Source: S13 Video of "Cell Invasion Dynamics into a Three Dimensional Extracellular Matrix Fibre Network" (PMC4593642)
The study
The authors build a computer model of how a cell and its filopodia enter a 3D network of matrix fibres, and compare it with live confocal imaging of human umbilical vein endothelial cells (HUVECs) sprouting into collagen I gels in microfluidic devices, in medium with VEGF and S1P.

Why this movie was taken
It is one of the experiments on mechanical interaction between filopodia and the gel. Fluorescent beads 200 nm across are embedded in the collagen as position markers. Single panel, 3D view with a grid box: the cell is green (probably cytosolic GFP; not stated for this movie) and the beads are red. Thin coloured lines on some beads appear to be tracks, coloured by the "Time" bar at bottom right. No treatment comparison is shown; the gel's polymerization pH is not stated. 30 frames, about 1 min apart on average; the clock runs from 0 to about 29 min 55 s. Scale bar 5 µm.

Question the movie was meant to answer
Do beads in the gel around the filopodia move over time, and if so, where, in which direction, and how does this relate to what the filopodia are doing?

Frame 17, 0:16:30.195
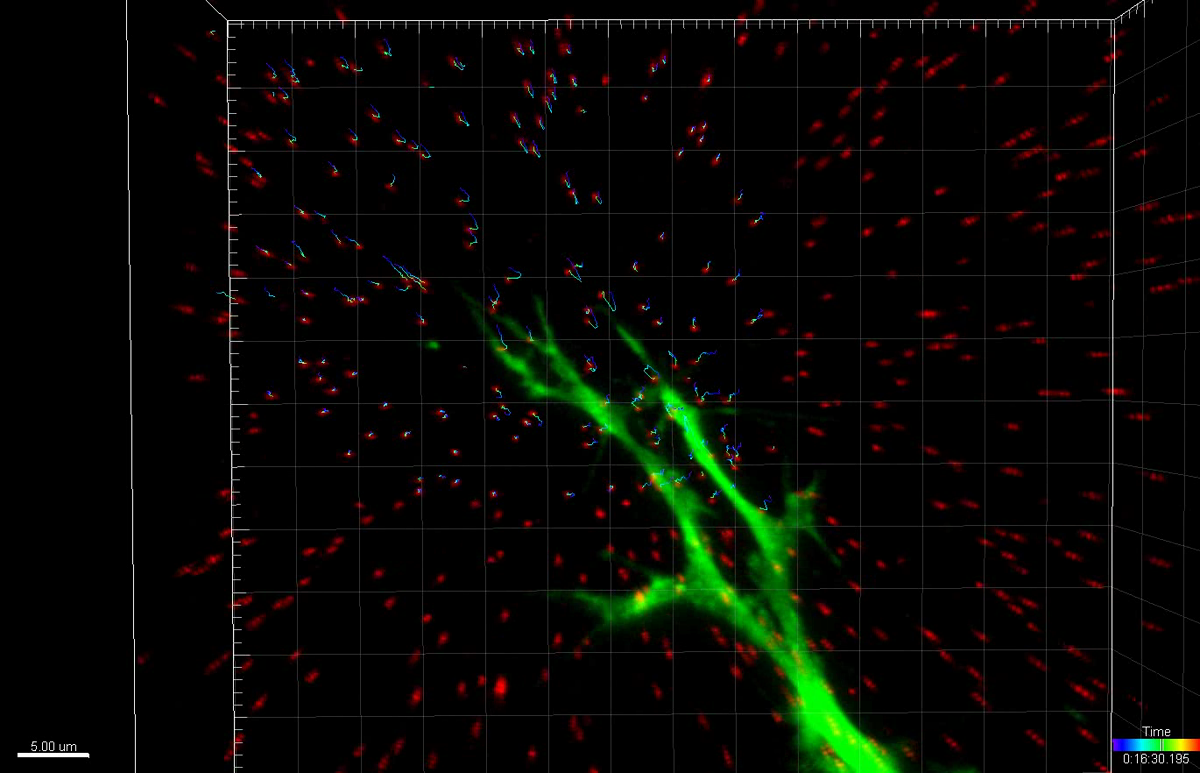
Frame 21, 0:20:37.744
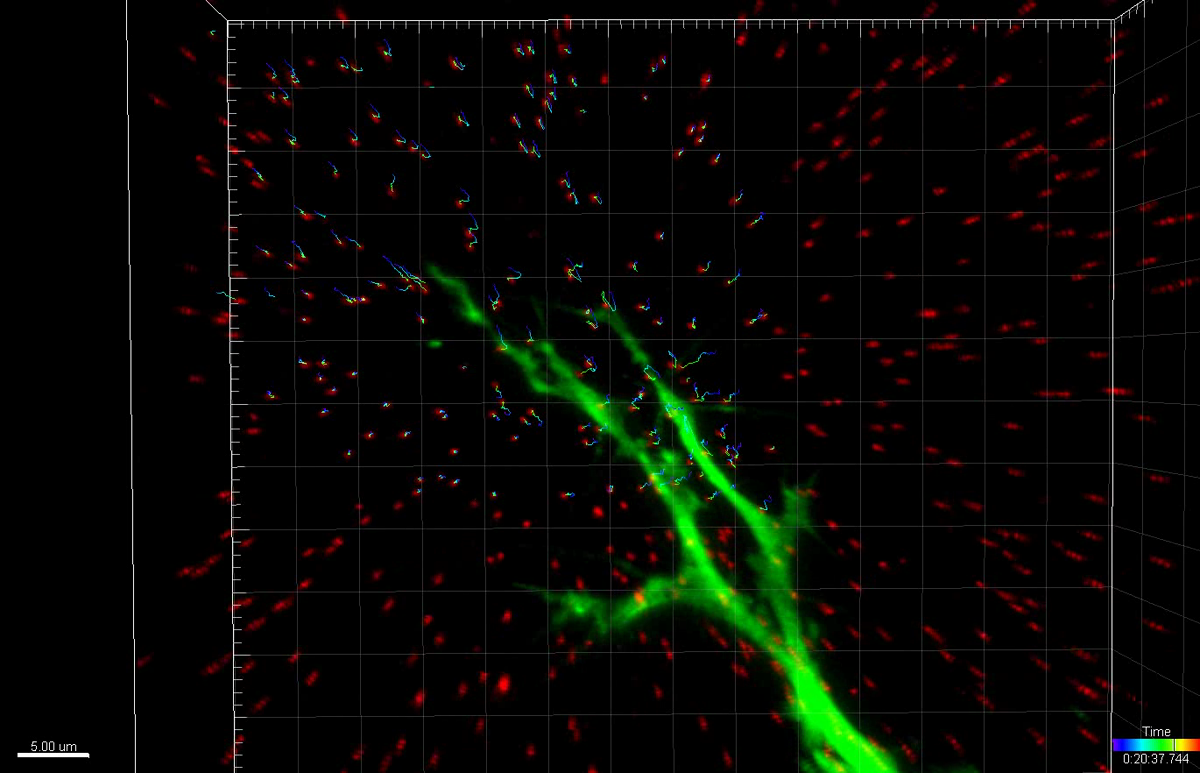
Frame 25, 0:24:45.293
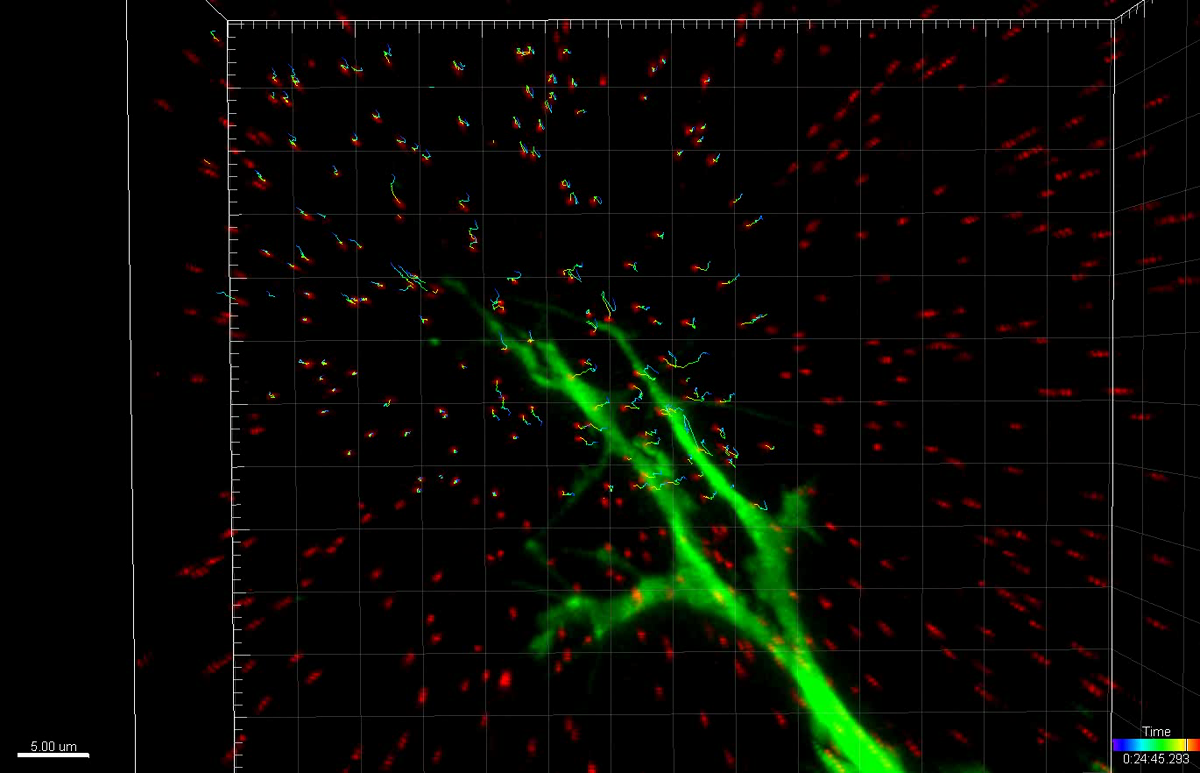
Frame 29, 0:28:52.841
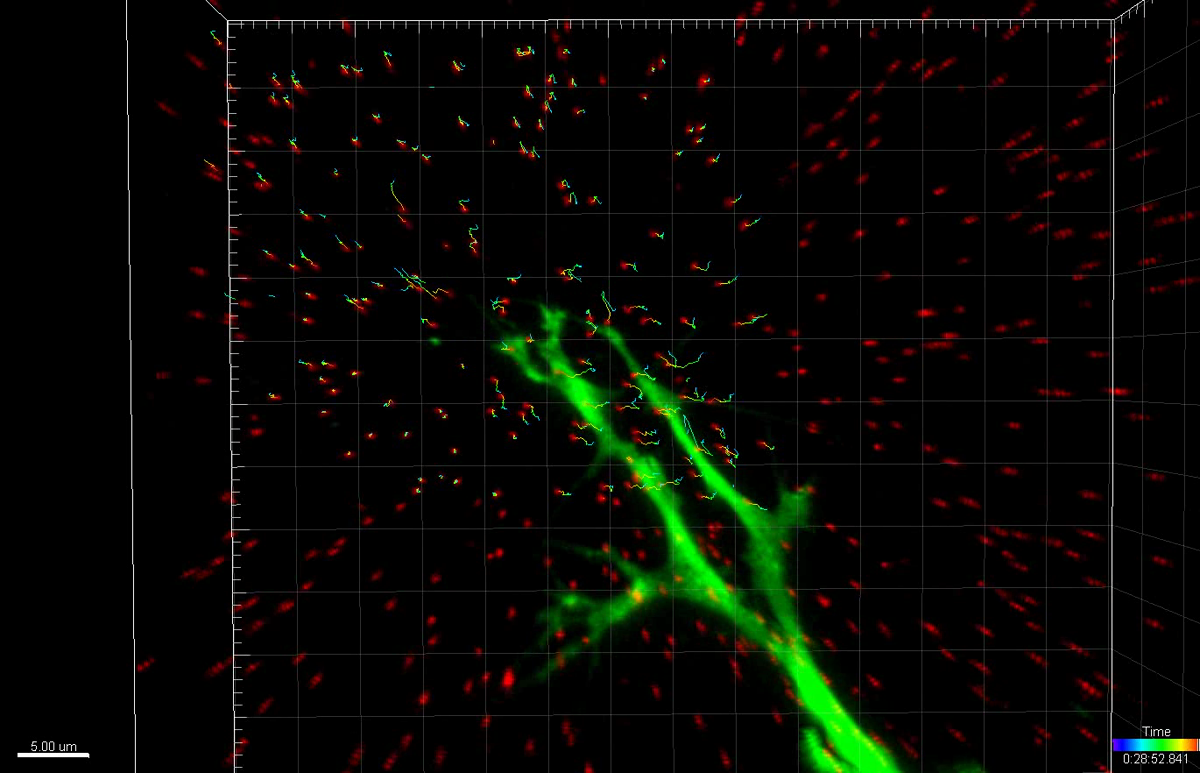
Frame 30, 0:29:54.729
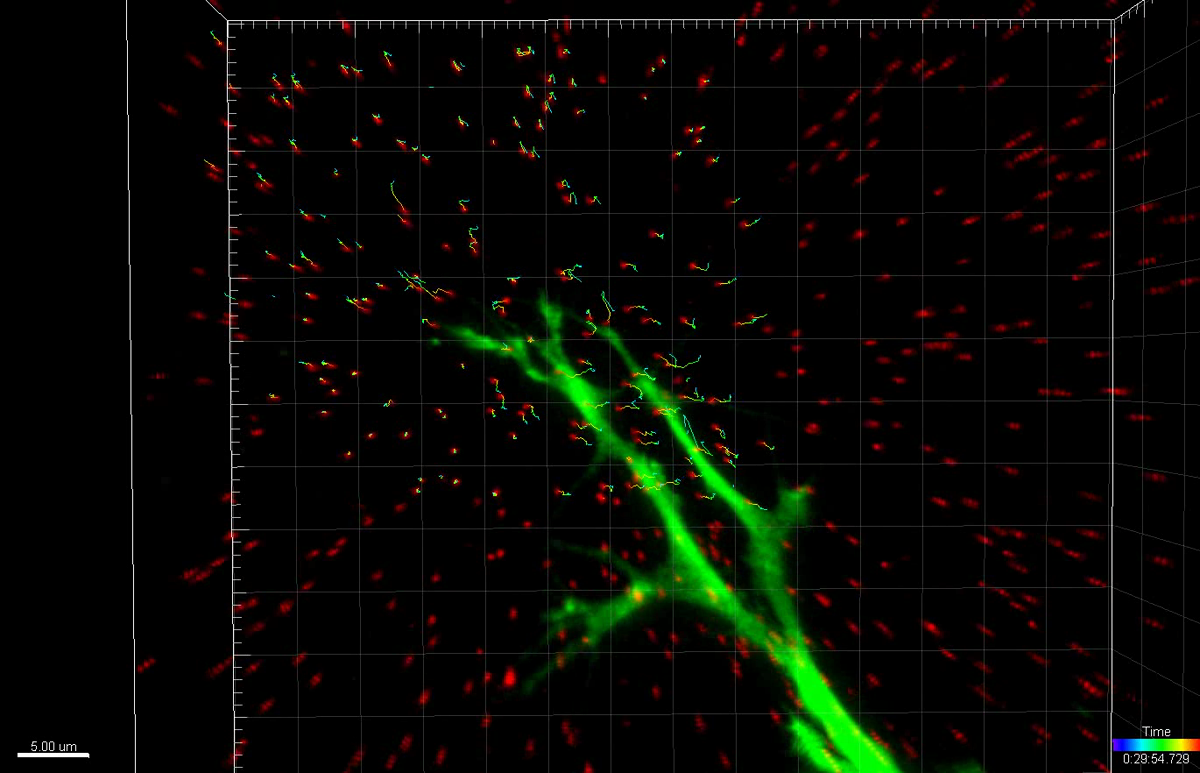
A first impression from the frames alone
Matrix gathers sideways at a mid-shaft site rather than at a tip. Frames: long sideways trails converge on the middle of the dimmer arm, where the shaft carries a ragged swelling, and this is the largest net displacement in the movie. Inference: the mid-shaft may be an active pulling zone with short protrusions. Alternatively the arm itself shifts or bows outward and carries attached beads along, which would make it passive towing.

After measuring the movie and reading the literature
Gel shifts sideways roughly with the cell arm
In one cell, beads beside the middle of an arm slide sideways by under a micron in nine minutes because the arm itself shifts by about as much, while the gel squeezes together mainly at the arm's forked tip, so the mid-arm does not look like a separate gathering site.

This is one event in one cell, seen as a 2D projection without adhesion, myosin or depth data. What moves the arm therefore stays untested. What can be tested is whether gel gathers onto the mid-shaft, and it does not.

The sideways motion is real. In frames 21-30, ten beads at the dimmer mid-shaft move left by 0.66 ± 0.25 µm and four between the arms by 0.83 ± 0.06 µm, while distant beads barely move. It is not the largest displacement: the best mid-shaft bead ranks fifth over the whole movie and seventh in the late window. The drawn trails mislead because they cover only some beads and recent times.

The arm moves too. Its outer edge shifts 0.73 ± 0.04 µm at six sites. The six beads on the shaft move 0.51-0.86 µm, on average 0.10 µm less than the edge; only two match within 0.15 µm, so the refutation criterion of exactly equal motion is approached, not met. The stronger test concerns neighbours. If the shaft drew gel in, trailing beads would gain on it and leading beads would come back toward it. None of seven trailing beads gains by more than 0.01 µm, and none of four leading beads comes back; the arm advances on them. Agreement with the edge is local: 4 of 10 beads within 4 µm match it, and 0 of 345 beyond 15 µm. The bright arm behaves similarly (4 of 6 on-shaft beads match), although gel between the arms moves more than that arm does.

Late gel compaction is centred on the distal fork: divergence there is -0.198 ± 0.030, against -0.001 ± 0.029 at mid-shaft, and 14 of 14 beads 3-6 µm from the fork move inward.

Several measurements favour the first reader. A whole-field fit converges near mid-shaft, the nearest seven beads move inward slightly, mid-shaft gel compacts mildly in frames 1-21, and the arm's outer flank is compacted later. A shaft that pulls while firmly stuck to the gel would also look like this. I therefore give approximate co-translation 0.65.

S14 shows that the same tracking can report the opposite, outward field; it does not test this event. The source paper reports bead motion toward tips, its simulation places displacement near tips, and the opened figures contain no bead-shaft comparison; S12 Fig was not opened. Opposed gel motion around endothelial sprouts is already known (PMC6946139). What remains is a small, single-cell detail.

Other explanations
1. Active hauling by a mid-shaft zone. For: swelling, ragged inner edge; global fit falls nearby; inward motion of the nearest beads; mild compaction in frames 1-21. Against: 0 of 7 trailing beads gain meaningfully on the arm and 0 of 4 leading beads move back to it; no late local convergence. A stuck shaft that pulls without slip would look like my reading, so only gathering relative to the shaft is excluded. Probability 0.15.
2. Arm carried passively by gel being pulled toward the fork or lower branch, versus arm moving first and towing gel. Both fit co-motion and cannot be separated here; this is left open inside the best explanation.
3. Pull by the transient outer filopodium (frames 23-26). For: motion speeds up in frames 22-27. Against: on-shaft beads had already moved 0.83-1.48 µm the same way in frames 1-21. As sole cause 0.05; as a contribution 0.3.
4. Bowing or straightening alone. Bow relative to the chord changes only about 0.2 µm in frames 21-30 while the edge moves about 0.9 µm in x. Probability 0.1.
5. Drift or display artefact. Opposite motion on the two sides and local decay argue against. Probability 0.02. Depth motion projected into the plane cannot be excluded.

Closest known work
Nearest: PMC6946139 (opened): HUVEC sprouts in bead-loaded collagen; protrusions pull gel toward the sprout base while gel at the base moves toward the tip. Same: opposed gel motion around endothelial protrusions at minute resolution. Left as new here: only a bead-by-bead comparison with a single arm's sideways shift, in one cell; I read part of that paper, not all.
PMC4593642 (source; passages opened): same movie, motion toward tips; no comparison with the shaft found.
PMC4909212 (opened): elongated cancer cells make stronger, dipole-pattern contraction, mostly tangential.
PMC7374753 (opened): fibroblast lateral protrusions pull neighbouring fibres inward; precedent for rival 1, on suspended fibres.
PMC3382645 (opened): single smooth muscle cells haul up and compact collagen over hours.
PMC11711618 (opened): displacement along endothelial sprouts in fibrin.
PMC4167701 (abstract only): shaft adhesions of filopodia in 2D.

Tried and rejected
Drawn trails as evidence (subset, recent time only). Whole-field convergence point as proof of a sink (local divergence and radial tests disagree). Shaft centroid as reference: moved 0.48 µm against 0.73 µm for the outer edge because the swelling changes shape. Inner edge: noisy. 'Exactly the same displacement' and 'no measurable slip', claimed in my first version: withdrawn, since only 2 of 6 on-shaft beads match within 0.15 µm. First edge script failed partway, rerun. Border divergence maximum in frames 1-21 ignored.

